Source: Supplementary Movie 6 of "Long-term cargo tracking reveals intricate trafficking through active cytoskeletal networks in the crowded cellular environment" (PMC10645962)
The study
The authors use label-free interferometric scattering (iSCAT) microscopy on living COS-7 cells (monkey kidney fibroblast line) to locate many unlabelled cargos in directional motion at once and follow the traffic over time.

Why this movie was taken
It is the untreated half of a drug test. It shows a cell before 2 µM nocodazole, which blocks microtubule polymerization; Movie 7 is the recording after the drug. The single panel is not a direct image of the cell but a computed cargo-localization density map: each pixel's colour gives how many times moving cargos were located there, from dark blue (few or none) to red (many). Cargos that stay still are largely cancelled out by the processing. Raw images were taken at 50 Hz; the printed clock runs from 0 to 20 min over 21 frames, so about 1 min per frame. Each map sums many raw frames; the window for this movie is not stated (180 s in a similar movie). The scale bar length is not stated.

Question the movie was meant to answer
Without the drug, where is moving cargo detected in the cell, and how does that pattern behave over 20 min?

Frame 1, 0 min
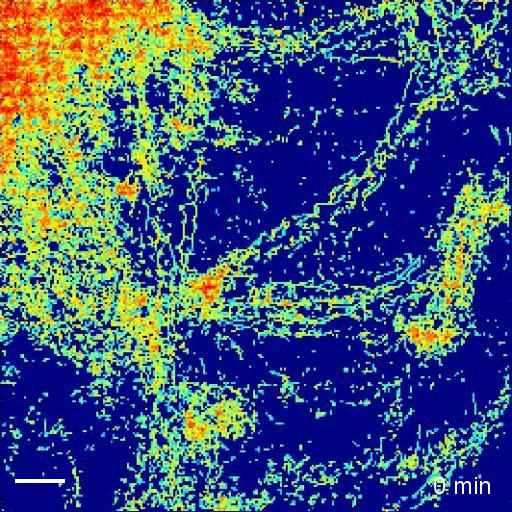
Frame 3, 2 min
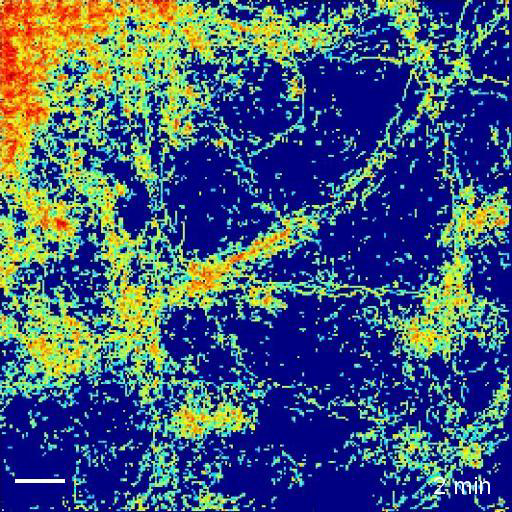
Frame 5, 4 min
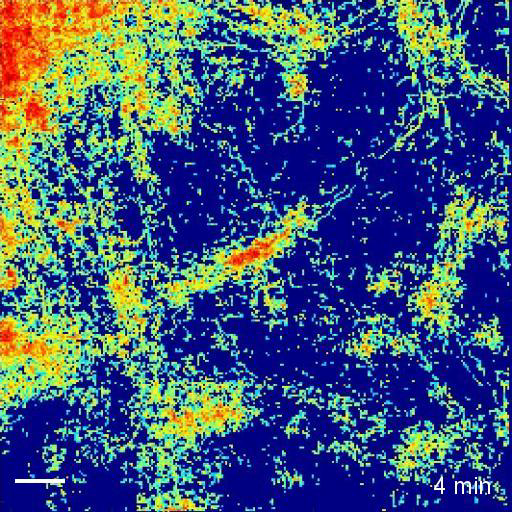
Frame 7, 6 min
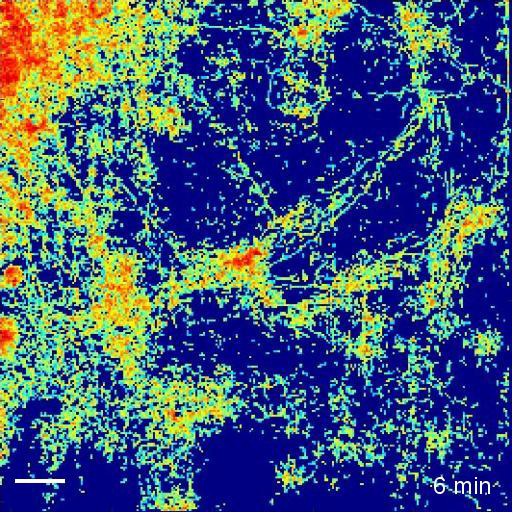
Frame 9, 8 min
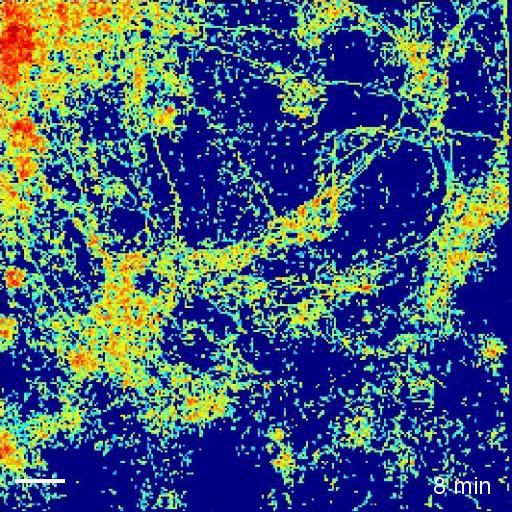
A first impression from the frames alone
The traffic peak moves outward by hop and dwell, and the hub forms around it. Seen: the corridor's peak does not slide smoothly. It sits at the inner end at 0 to 1 min, about one scale bar farther out at about 3 to 7 min, and more than a scale bar beyond that at 8 to 10 min. It then settles slightly back at 11 to 15 min, where the four-armed hub appears. The compact patch is already there at 10 min, before two fine outward lines and two side arms sharpen at 11 to 12 min, so accumulation precedes the visible crossing. Inference: one organelle group or a mitochondrion may be moved in steps between preferred docking sites, then act as an obstacle or contact point that attracts or slows other cargos. The earlier notes treat the hub as a filament crossing that collects cargo; this order allows the reverse. Alternative: separate groups gather and disperse at fixed sites. The map sums about 3 min, which smooths movement and could blur a faster slide.

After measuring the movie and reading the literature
Cargo cluster seems to move outward in steps
In one untreated cell, the busiest patch of moving cargo on one track shifts outward with one pause of several minutes, but whether the same cargos moved, and whether the patch or the crossing came first, cannot be told from these maps.

First, what is missing: no short-window data, particle tracks, raw images or labelled tubulin cover this event. Whether the same cargos moved, and what caused the hub, cannot be tested here. Everything below rests on one corridor in one cell.

Cells move vesicles along filaments in runs and stops. This movie maps where moving cargo was found in overlapping 3-minute windows. The first reader saw the busiest patch on a corridor move outward by hop and dwell, and proposed that the patch preceded the four-armed hub.

The shift is partly confirmed. The peak stays at the inner end for three frames, moves one scale bar, stays for five frames, then appears 1.3 to 2 bars farther out before settling back. The five-frame stay exceeds the window overlap; a simulated steady slide gives one in 1 to 6% of runs. There is no drift. The other two stays are no longer than the overlap, and the second hop is lost with wide bands, log counts or occupancy. At transitions the patch stretches or sits at two sites.

Whether cargo was transferred is open. Site peaks come in order and the corridor total is nearly level in frames 3 to 10. Yet the hub site held counts by frames 3 to 4, the inner site never empties, and gains do not match losses.

The hub order is not established. Two arms are the old corridor. An upper-left track is found in 6 of 7 frames from 3 to 9, though only 2 of 3 non-overlapping windows, and no better than the best tenth of control paths. It may be a neighbouring track. It fades at frames 10 to 11 and returns more sharply. Only the lower-right arm, 1 of 4, clearly sharpens after the patch.

The likeliest reading is a cargo packet such as the paper shows in another cell, where snapshots resolve several particles, with part held at a crossing, as microtubule intersections are dense in cargo and vesicles pause there. I measured both published packets in Movie 5: both travel, but 0 of 2 clearly repeats the long mid-route dwell. Separate groups gathering at fixed sites remain a close rival. A single mitochondrion is possible but unsupported. Nocodazole shows fixed patches, not a matched test.

The paper prints three maps of this recording without mentioning the shift. The scale is uncertain two-fold.

Verdict: an ordinary, single-case sequence of a known kind; the stepwise transfer is plausible, the claimed hub order unproven.

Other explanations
(a) Separate groups gather and disperse at fixed sites, about 35%. For: two patches at once at frames 8-9, inner patch reforms at frames 15-21, counts do not balance. Against: level corridor total, ordered timing. The maps cannot separate this from the packet reading.

(b) One large organelle or mitochondrion moved between docking sites, about 5%. For: compact patch that dwells. Against: patch stretches and splits; packets in the other cell are several particles. The only raw control image is at 0 min.

(c) Window or display artefact, about 5%. Against: plateau test, drift, about 1% saturation. Local change of height or focus is not excluded.

Hub order, judged separately. Crossing first: upper-left track probably there before frame 11, but only moderately above chance. Cluster first: the lower-right arm does appear afterwards, 1 of 4 arms. Neither is excluded.

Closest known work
Nearest: PMC10645962 (opened, the source): travelling cargo packets, dense intersections and jams. Left as new: only a minutes-long dwell of one such patch in a second cell.

PMC5482975 (opened, passages): endolysosomes pause at tight microtubule intersections and are then cleared; it recounts Balint et al. 2013 (not opened). Same: crossings hold cargo. Differs: single labelled vesicles, stabilised microtubules, no travelling cluster.

PMC12937800 (abstract only): pause-and-run of single vesicles. PMC6823667 (abstract only): crowding in axons, review.

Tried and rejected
Jet decoding is approximate; peak tracking was repeated with log counts and occupancy, which do not keep the second hop. One-minute deconvolution (21 windows, 23 bins) is a guide only. The outer-arm line measure ran at its offset limit, so I used the zoom. Landing position of traced paths is uninformative because null paths also land near the hub. The random-chain test is post hoc. My first draft counted Movie 5 as a repeat; measured at three widths, its mid-route stays are no longer than the overlap, so that is withdrawn. My first draft also said the crossing was in use first; the null of a check makes that only probable.

